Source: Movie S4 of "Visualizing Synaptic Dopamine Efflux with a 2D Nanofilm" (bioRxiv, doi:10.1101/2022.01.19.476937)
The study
The authors grow rat primary midbrain dopamine neurons, together with cortical neurons, on DopaFilm, a glass surface coated with carbon-nanotube sensors whose near-infrared fluorescence rises when dopamine reaches them. They use it to study dopamine signalling around these neurons.

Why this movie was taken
It is the example of a dendritic process in a light-stimulation experiment. Neurons carry TH-GFP, to identify putative dopamine neurons, and the red-light-activated opsin ChrimsonR; the standard stimulus is 5 pulses of 561 nm light at 25 Hz, but its time in this movie is not stated. Widefield imaging, 40x objective, room temperature. Single panel: green is presumably the TH-GFP image, recorded before the activity imaging and so a still background; the overlaid colours (dark blue, magenta to red) are presumably the DopaFilm signal change (ΔF/F), though no colour key is given. The printed clock runs from 0.00 to 32.89 s over 300 frames, about 0.11 s per frame. Scale bar 20 µm.

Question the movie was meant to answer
Does the DopaFilm signal change during the recording, and if so when, where relative to the green process, and with what spread and duration?

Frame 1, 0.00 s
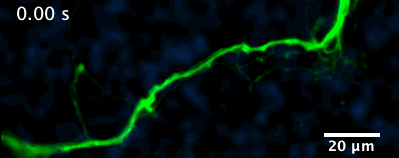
A putative dopamine neuron, marked by TH-GFP, runs a thick dendritic process across the DopaFilm and gives off much finer branches, including a tangle near one bend. Some of these could be axons, its own or another cell's, and unlabelled cortical neurites probably share the surface.

Dopamine neurons make dopamine from tyrosine through tyrosine hydroxylase and load it into vesicles with VMAT2. From other work, they release it from dendrites as well as axons, by calcium-dependent exocytosis; dendritic dopamine acts on D2 autoreceptors that restrain firing. Light opening ChrimsonR should depolarise the cell, fire spikes and admit calcium. Released dopamine would then spread by diffusion until dilution and reuptake by the dopamine transporter lower it. The film beneath reports dopamine that reaches it, so the experiment asks whether this dendrite releases and how far the signal travels.

At present the system appears to be at rest. DopaFilm shows only weak, scattered patches, as common far from the dendrite as beside it, with no band or hotspot following the process. That pattern fits sensor noise and gives no evidence of release, though low tonic dopamine would be hidden in a ΔF/F baseline. The GFP image gives anatomy only and says nothing about activity.

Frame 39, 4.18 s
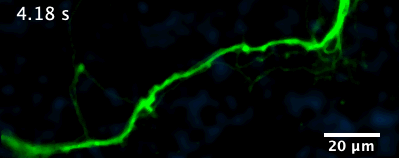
The dendrite still gives no detectable sign of releasing dopamine over these 4 s. DopaFilm's faint patches come and go without building up along the process, around its branch tangle or at its thickened bend. Two small, stronger spots near 2.1 s lie well away from the dendrite; they are gone by 2.75 s and leave no spreading halo, so they are best read as sensor flicker. Brief release from an unlabelled neurite is possible but unsupported.

The patches are generally sparser from about 3.5 s, near the process and far from it alike. That points to baseline drift rather than reuptake around this neurite, which should lower the signal locally.

From other work, many dopamine neurons fire spontaneously at a few spikes per second. If this cell is doing so, each spike probably releases too little dopamine here to rise above the noise. The light may not have been delivered yet, so this quiet says nothing about whether the dendrite can release when driven.

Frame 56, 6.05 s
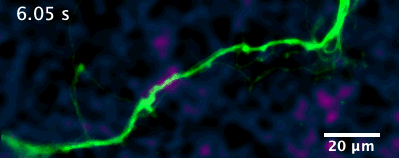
The system has just left rest: in a single frame, between 5.94 and 6.05 s, DopaFilm rises across most of the field, after staying near its noise floor. This is probably the response to the light, since five pulses at 25 Hz span only about 0.2 s, although the movie does not mark the stimulus.

The dendrite may now be releasing dopamine. The clearest local rise follows the process for roughly 15–20 µm just beyond its thickened bend, as expected if ChrimsonR-driven spikes admit calcium and trigger exocytosis at a few sites. The rest of the dendrite shows no such band, so any release is uneven.

Stronger patches also lie some 10 µm or more from the dendrite, including below the branch tangle. Fine or unlabelled dopamine axons could supply them. The weak field-wide rise, near and far together, could be diffusing dopamine from many sources or stimulus light reaching the detector. Light leakage should vanish with the pulses; released dopamine should outlast them.

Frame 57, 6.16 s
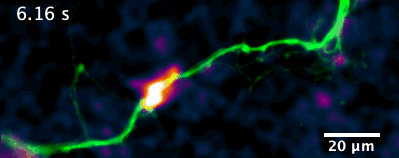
The dendrite is now very probably releasing dopamine from a restricted stretch. Within one frame, about 0.11 s, DopaFilm jumps to the top of the display scale in a core roughly 4 by 9 µm at the thickened bend. A weaker tail follows the process where it had begun to rise at 6.05 s, and the whole signal spans about 20 µm. Such speed fits near-synchronous vesicle fusion, probably after spike-driven calcium entry, at one or several closely spaced sites. Free dopamine can diffuse about 10 µm in this time, so the halo overstates the release zone.

Most of the dendrite stays dark, despite presumably sharing the depolarisation, so release machinery or calcium entry may be concentrated here. A fine axon crossing the bend could also be the source. Only faint rises appear at the process's far lower end and near the branch tangle.

The field-wide rise eases by about a third but persists, far from the process as well as near it. It is still too early to say whether it is stimulus light or diluted dopamine; only the local signal keeps climbing.

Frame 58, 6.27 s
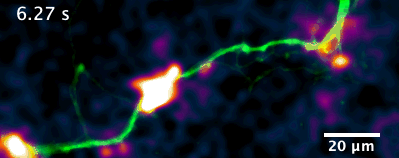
The dendrite's neighbourhood now releases dopamine at several separate sites, so my earlier "restricted stretch" was too narrow. DopaFilm climbs steeply at the process's lower end and around the upper bend with its branch tangle, both where it was only faintly raised at 6.16 s. Strengthening in the same places argues against noise. These sites lie about 55 and 65 µm from the first hotspot, too far for its dopamine to supply them in 0.11 s, and the dendrite between them stays largely dark. Each probably has its own release, driven by shared depolarisation; weaker sites may cross the noise floor later as successive spikes add calcium and dopamine.

At the tangle, a compact peak about 5 µm wide sits at the tip of a fine branch, separate from the signal over the thick process. A fine dendrite or a dopamine axon could be its source.

The first hotspot's saturated core lengthens from about 9 to 17 µm, consistent with continued release plus diffusion, but saturation hides the true peak.

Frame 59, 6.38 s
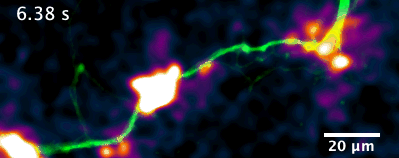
Dopamine is still accumulating around the upper bend, and release there now resolves into a cluster of sites. DopaFilm saturates at the fine-branch tip, and a second peak of similar strength emerges on the thick process about 7 µm away. Weaker peaks brighten beside a thin side branch above the bend and on the process toward the first hotspot. The dips between them argue against one source spreading outward; several vesicle clusters, in this dendrite or in axons touching it, probably contribute.

The two small sites beneath the lower bend and the process's lower end also strengthen. If five pulses began near 6.05 s, they should be over, so lingering calcium, late vesicle fusion or slow sensor binding may sustain the rise. The weak field-wide lift is also still present, longer than a 0.2 s train should last.

The first hotspot keeps its angular outline and its length of about 17 µm, but its saturated core widens from about 8 to 12 µm and grows by about half in area. Dopamine is therefore still spreading or being released there, mainly to the sides of the process, although saturation hides the balance between the two.

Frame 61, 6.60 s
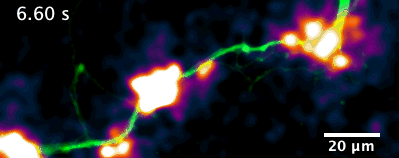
Dopamine is still building up at most sites around the dendrite, while the weak field-wide lift collapses. DopaFilm far from the process drops by more than half at 6.49 s, together with the patches below the branch tangle that rose with it at 6.05 s. The release sites keep rising. Loss everywhere at once, after about 0.4 s, fits stimulus light or a brief shift in the recording better than widespread dopamine, and weakens the case for axonal release at those patches.

At the upper bend, the peak on the thick process lengthens from about 4 to 10 µm, mainly along the process. That points to release along a stretch of membrane, or to dopamine held in the narrow gap between dendrite and film; free spread would be rounder. The thin-side-branch site and the one toward the first hotspot also saturate. The fine-branch tip dips at 6.49 s with the whole field, then recovers, so its dip says nothing about release there.

Both sites beneath the lower bend strengthen, and a weaker one emerges across the process, as does the small site just beyond the first hotspot. That hotspot's core barely widens while its fainter margin extends. The dendrite between sites stays largely dark, so strong signal remains local.

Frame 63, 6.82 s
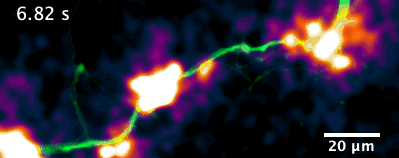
The dopamine signal at the first hotspot reaches a plateau, while the other sites still gain. DopaFilm's saturated core at the hotspot no longer enlarges, so new release and loss by dilution or reuptake may be close to balance there, although saturation could hide further change. The lower end's core grows by about 15%, and the pair of sites beneath the lower bend also still enlarges.

Dopamine gains most ground at the upper bend. On the outer flank of the thick process, DopaFilm strengthens in patches until the raised zone reaches roughly 10 µm from it, and the gaps between peaks partly fill in. Diffusion from the strong sites could readily cover this distance in 0.22 s, but the flank's patchiness suggests that weak sources, perhaps fine axons, also contribute. Faint halos appear above the first hotspot and above the lower end, probably diluted dopamine, though they are close to noise.

One small peak beside the thick process dims and rebounds within these two frames, a reminder that single-frame changes at small sites need not reflect release.

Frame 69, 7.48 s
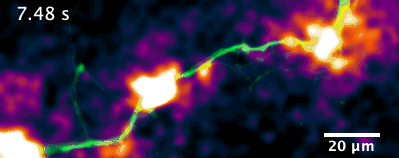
Dopamine around the dendrite begins to turn over this interval: supply at the small sites and the first hotspot falls behind loss, while dopamine already released spreads outward. DopaFilm drops first and furthest at the small sites. The pair beneath the lower bend fades from saturation within about 0.6 s, and the satellite peaks around the upper bend dim after a brief merging near 7.15 s. The first hotspot's saturated core shrinks by about a quarter. The lower end does not shrink; its core still enlarges slightly, so supply there may last longer or start from a larger load.

Meanwhile, the weaker halo around the upper bend broadens by about 40% in area and partly fills in, and the flank of the first hotspot strengthens. Falling peaks with rising surroundings point to diffusion; scattered light should fall with its source, and reuptake alone would not raise the neighbours. A patchy zone 15–20 µm across also fills in above the lower end, mostly between 6.9 and 7.5 s. Diffusion from the nearby core could deliver dopamine on this timescale. Its nearly straight edge, however, suggests that film coverage or sensitivity sets its limit.

One spot farther up the thick process stays bright, so weak late release there remains possible.

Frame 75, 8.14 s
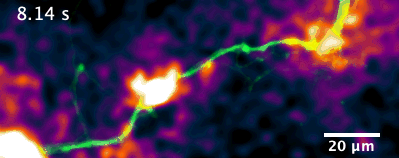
Dopamine is now clearing from the upper bend, the most visible loss so far. DopaFilm's large peak there shrinks stepwise and drops out of saturation by 8.14 s, and its satellites dim. The faint halo stops spreading on the outer flank but still extends below the branch tangle, so dilution and probably reuptake outpace supply at the peaks while dispersed dopamine lingers. The first hotspot loses about a quarter of its saturated core. The lower end stays saturated, hiding any fall.

The upper-bend peaks sink in place, still distinct at about 5–7 µm apart. Free dopamine should blur such gaps within about a tenth of a second, so slow unbinding from the sensors, uneven sensor response or lingering release probably preserves the pattern. The decay may therefore lag true clearance.

The patchy zone above the lower end gains only a little more and levels off, as expected if the spreading dopamine has nearly filled it. A faint spot strengthens about 13 µm below the first hotspot, off the process; with the halos so widespread, diffused dopamine or weak local release could produce it.

The spot I suggested might show late release farther up the process now dims, weakening that idea.

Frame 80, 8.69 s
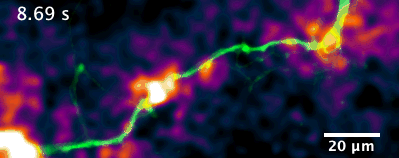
Dopamine is now clearing quickly from the first hotspot too. DopaFilm's saturated core there, which had been shrinking slowly since about 7 s, contracts from about 14 µm across at 8.14 s to roughly 6 µm, mostly after 8.36 s. The apparent acceleration may only mark a smooth decay crossing the display ceiling. The surrounding halo does not brighten, so dilution into the medium, probably with reuptake, now outweighs outward spread.

The shrinking core uncovers a maximum at the bend, a weaker arm along the process and a separate weaker patch off its side. The angular outline I noted at 6.38 s therefore probably reflects several unequal release sites or uneven sensor response.

The upper bend keeps fading, and its faint outer halo now contracts, while the lower end stays saturated and loses only its margin. This order fits similar clearance from different starting amounts. The small site just beyond the first hotspot holds its level, so slow unbinding or weak continuing release may sustain it.

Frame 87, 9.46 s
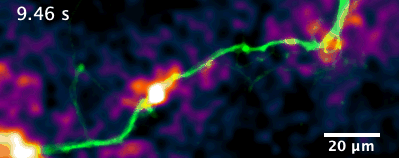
Dopamine is now clearing at the lower end of the process, the last large site to show it. DopaFilm stays saturated there until about 9.0 s, then drops below the display ceiling over much of the area by 9.46 s. This uncovers a maximum roughly 5 µm across near the process and weaker signal toward the field edge, so a strong source probably lies close to this process. The patchy zone above it also fades, though unevenly.

The first hotspot behaves differently: its weaker arm dims, but a rounded core about 6 µm across stays saturated, more than 3 s after onset. Free dopamine should leave so small a spot well within a second. Slow sensor unbinding could hold the signal, but spontaneous hotspots in the study's other recordings fall to half within about 0.3–0.7 s, so unbinding alone is a doubtful explanation. A very high starting load or continuing release probably contributes.

The upper bend keeps dimming toward a small residue on the process. The small site beyond the first hotspot, which I said was holding its level, largely fades by 9.24 s, so sustained release there is unlikely.

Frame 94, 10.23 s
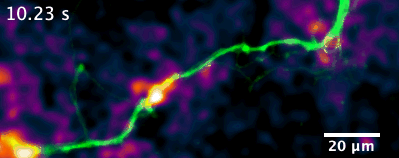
Dopamine keeps clearing from all three large sites, and no new site appears. At the first hotspot, DopaFilm's saturated core, which had outlasted the others, contracts from about 6 to 4 µm. A steady release should have held it, so continuing release at a constant rate becomes less likely. A large starting load that takes seconds to fall below the display ceiling is the simpler explanation, though release that is itself waning could look similar.

The hotspot's remaining signal lies along the process and partly beside it, with one separate weaker patch off its side. The apparent band along the process matches the GFP outline, so overlay blending probably sharpens it. Release from this dendrite and from an axon running along it remain equally possible.

The lower end loses most of its remaining saturation, leaving its maximum close to the process. The upper bend sinks almost to the level of its faint halo, and its small residual spots flicker too much to indicate renewed release. The patchy zone above the lower end also weakens. No surroundings brighten, so loss still outweighs spread.

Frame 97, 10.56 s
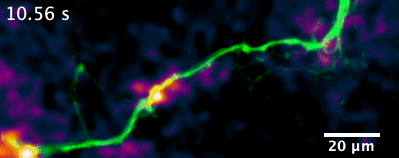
Dopamine continues to clear, and over 0.33 s no site shows renewed release. At the first hotspot, DopaFilm's core drops just below the display ceiling by about 10.45 s, while the weaker patch beside the process and the surrounding halo dim. The core's decline weakens the case for steady release still further.

The whole field also falls, however, by more than half far from the process. Much of the loss at the faint halos is therefore probably baseline drift rather than local reuptake, and the step should not be read as a burst of clearance.

The upper bend's satellites sink to the level of their faint halo. The lower end loses little: its outer part dims, but a compact peak next to the process persists, flickering slightly. With the surroundings darker, the hotspot's core and a weaker flank signal are seen to lie partly beside the process, leaving a dendritic or adjacent axonal source equally open.

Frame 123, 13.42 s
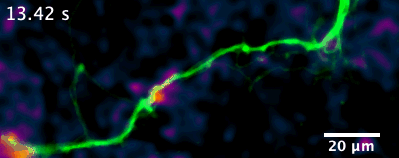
Dopamine clearance continues into a slow tail: more than 7 s after onset, signal remains mainly at the first hotspot and the process's lower end. By 13.42 s, DopaFilm has fallen well below the display ceiling at both, the upper bend has sunk almost to background, and the patchy zone above the lower end is close to it. In midbrain slices, currents evoked by dendritic dopamine decay in about 0.5 s because transporters take it up [PMC6754207]. So long a tail here suggests weak reuptake at room temperature, a large load or slow sensor recovery.

The fall is not smooth. The whole field recovers between 10.7 and 11.0 s from its shared dip. Then the hotspot and the lower end dim by about 11.4 s and rise together over about 0.6 s, briefly touching the display ceiling near 12 s before fading. The far field stays level during this second rise, so simple drift does not explain it. Weak renewed release at both sites is possible, but the rise is much slower than the evoked jump, the upper bend does not join in and no halo expands; a slight focus change remains an alternative.

The small spot about 13 µm below the hotspot, faintly raised since about 8 s, strengthens again from 11.44 s and fades by 13.42 s. It outlasts most flicker, so weak release from an unlabelled axon is possible, but the evidence is poor.

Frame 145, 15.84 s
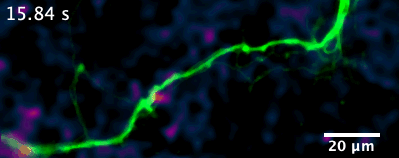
Dopamine signal keeps draining from the last two sites, and almost 10 s after onset little remains. DopaFilm falls at the process's lower end mainly between 13.86 and 14.63 s. At the first hotspot it holds until about 15.07 s, then drops to a small, weak remnant beside the bend. The upper bend is now only slightly above background. Loss at separate times fits local differences in remaining load or sensor unbinding, although noise blurs the order.

Both remaining sites and the patch off the hotspot's side brighten briefly near 13.86 s, and the hotspot again near 14.74 s. The second rise is accompanied by one across the far field, and no halo spreads in either, so shared noise or focus drift is more likely than spontaneous release, at least for the second.

The small spot about 13 µm below the hotspot, which had faded, is visible again from 15.07 to 15.84 s. Recurrence in one place could mean weak release from an unlabelled axon, but a locally noisier patch of sensors would also repeat.

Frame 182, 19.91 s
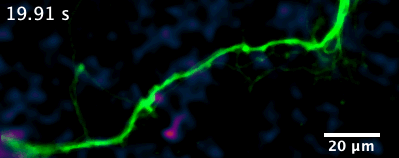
Dopamine around the dendrite has almost returned to baseline, about 14 s after onset, with no convincing new release. At the process's lower end, DopaFilm sinks mainly by about 17.7 s and then holds a weak level, still above the distant background, as a patch at the field edge. The first hotspot keeps a weak remnant beside the bend, about as strong as at 15.84 s until near 19 s. It dims near 17.6–18.2 s and recovers by 18.59 s, but the whole field dips and recovers with it, so baseline drift explains this better than pulsed release. The upper bend sinks close to background. Slowly cleared dopamine or slow sensor recovery can explain the remaining tail, but it is now barely above noise.

The small spot about 13 µm below the hotspot persists at varying strength and ends as one of the strongest signals, without a spreading halo. Weak release from an unlabelled axon remains possible. However, another fixed spot, about 22 µm from the hotspot on the opposite side of the process, also waxes and wanes, which favours locally noisy sensors.

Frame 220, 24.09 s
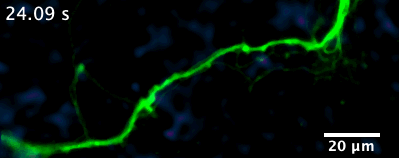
Dopamine around the dendrite is now back close to DopaFilm's noise, about 18 s after onset, so clearance from the evoked release looks essentially complete. The lower end's weak patch remains until about 21.34 s, then fades nearly to background, and the upper bend stays quiet. Patches across the field thin by about 22.1 s, far from the process as well as near it, so part of this last drop is probably baseline drift.

The first hotspot is dark at 22.00 and 22.66 s, then a compact spot about 4 µm wide appears beside the bend. It rises over about 0.2 s to a peak at 23.43–23.54 s, decays over the next half second and is still faintly present at 24.09 s. The far field stays flat throughout. A fast rise and slower fall at an earlier release site is the best candidate so far for a small spontaneous release, resembling the spontaneous hotspots in the study's other recordings. It is a single faint event without a visible halo, however, so sensor flicker is not excluded.

The persistent spot about 13 µm below the hotspot weakens gradually from about 21.5 to 24 s, more slowly than the field-wide drop near 22 s. Drift alone therefore does not explain its fading.

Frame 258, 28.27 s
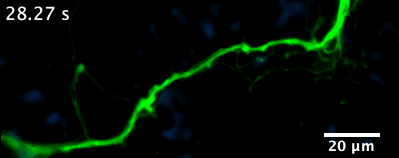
The system remains at rest, about 22 s after onset, with no clear sign that the dendrite releases dopamine again. DopaFilm shows only weak patches that wax and wane over roughly a second, and these are sparser by 28.27 s both near the process and far from it. At 26.84 s two spots above the lower end, roughly 10 and 15–20 µm from the process, brighten together. Patches beside the bend and near the upper field edge are also raised then, and no halo spreads, so a shared fluctuation explains this better than a spontaneous spike.

The same spots recur in place, some where evoked dopamine had been high. Locally noisy or more responsive sensors probably cause this, although traces of slowly unbinding dopamine cannot be excluded. The patch beside the bend stays faintly raised until about 25.4 s and returns near 27 s, each time weaker than at 23.43 s and without another rise as distinct. That neither confirms nor rules out the small spontaneous release I considered then. Spontaneous firing, if present, still releases too little here to detect with confidence.

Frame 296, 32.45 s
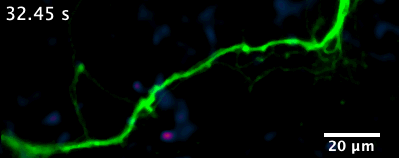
The dendrite stays at rest to near the end of the recording, about 26 s after onset, but one site off it becomes active in its own right. The recurring spot about 13 µm below the first hotspot climbs in DopaFilm signal from 28.27 s and holds a fluctuating maximum from about 29.6 to 30.8 s, the strongest signal since the evoked response cleared. It falls by about 31.4 s to roughly 60% of that level and stays there to 32.45 s. The rest of the field does not rise with it, so shared drift cannot explain this episode.

Spontaneous release from an unlabelled axon is possible. However, the spot builds over a second or more, unlike the evoked jump within about 0.1 s, and stays about 4 µm wide while free dopamine should spread. Repeated release might produce this, but an unstable sensor patch or debris fits at least as well. A faint arc linking it to the bend recurs without travelling outward, so it gives no evidence that dopamine is spreading from the spot.

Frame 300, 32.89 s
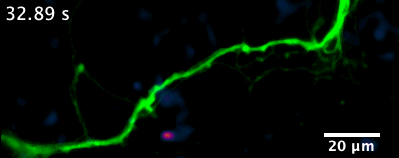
The dendrite ends the recording at rest, about 27 s after onset, with no detectable new release. DopaFilm's weak patches beside the bend and across the field only flicker over this 0.44 s.

The spot about 13 µm below the first hotspot brightens very slightly and holds to the end, still about 4 µm wide. A lasting, non-spreading signal suits an unstable sensor patch or debris better than brief axonal release, though repeated release cannot be excluded.

Over the whole movie, the system gives one clear dopamine response, probably light-evoked. It starts near 6 s at separate sites along the process and reaches roughly 10–20 µm around each. The first hotspot's core is largest near 6.6–6.8 s, the upper bend's near 7 s, and the lower end and the diluted halos stay maximal until about 8–8.5 s; the response then fades over 10–15 s. Such patchiness argues for localised release sites, but whether they belong to this dendrite or to adjacent dopamine axons remains unresolved.

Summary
Dopamine neurons package dopamine into vesicles and, from other work, release it from dendrites as well as axons when calcium enters; diffusion and transporter reuptake then clear it. Here DopaFilm stays near noise until 5.94 s. A weak field-wide lift follows in one frame, lasts about 0.4 s and is probably stimulus light or a recording shift. Within it, dopamine very probably rises at the thickened bend by 6.05–6.16 s, and by 6.27 s also at the process's lower end and upper bend, about 55 and 65 µm away. The timing suggests spikes driven through ChrimsonR, although the stimulus is unmarked. Long stretches between sites show little signal. The first hotspot's core is largest near 6.7 s and the upper bend's near 7 s, while the lower end and the weaker halos stay maximal until about 8–8.5 s. Signal drops below the display ceiling at the upper bend by about 8.1 s, over most of the first hotspot by 8.7 s and over much of the lower end by 9.5 s, although saturation hides when each decline began. A weak tail merges with noise by 20–24 s. One small spot off the process, faintly raised since the response, climbs again near 30 s, more probably from unstable sensors than release.

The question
Yes: DopaFilm changes once, strongly. The movie answers "when" and "where" clearly, but spread, duration and source only partly. The 0.00 s frame shows rest. At 6.38 s the signal sits in discrete sites along the green process and just beside it, reaching roughly 10–20 µm around each. At 8.69 s the hotspots are shrinking amid weak halos; at 15.84 s small remnants remain; at 32.89 s the process is quiet. The main response lasts about 10 s, with a tail to 14–18 s after onset. Saturation hides peak size and drift blurs the edges. Slow sensor unbinding may lengthen the decay, but spontaneous hotspots in the study's other recordings fall to half within about 0.3–0.7 s, so it is unlikely to be the whole reason. The authors title the movie evoked release from a dendritic process; within the movie itself, the stimulus link and a dendritic source remain inferred.

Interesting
1. Release sites are sparse, with largely silent dendrite between them, yet all start within about 0.3 s. In the study's spontaneous dendrite movie, sites light up at different times, which supports one shared trigger here. Release machinery may be clustered: evoked dendritic release in the midbrain needs the active-zone protein RIM [PMC6754207]. I am confident of the patchiness, less so of its cause, since film sensitivity may vary. Puff uniform dopamine to map sensitivity, then stain for VMAT2, RIM and bassoon.

2. Several peaks lie off the thick process, at a fine-branch tip and beneath the lower bend. Fine or unlabelled dopamine axons may contribute to an apparently dendritic response. Confidence is moderate. Stain afterwards for MAP2, TH and an axonal marker, or stimulate only the dendrite.

3. A patchy zone above the lower end fills in from about 6.8 s, half a second after the nearby core, and levels off near 8 s. Diffusion from that core fits the delay, but the zone ends at a nearly straight edge, where spreading dopamine should fade smoothly. Patchy film coverage or sensitivity probably shapes it; a source outside the field is less likely. Confidence is moderate. Image the bare film and a uniform dopamine puff in the same field, with an unsaturated scale.

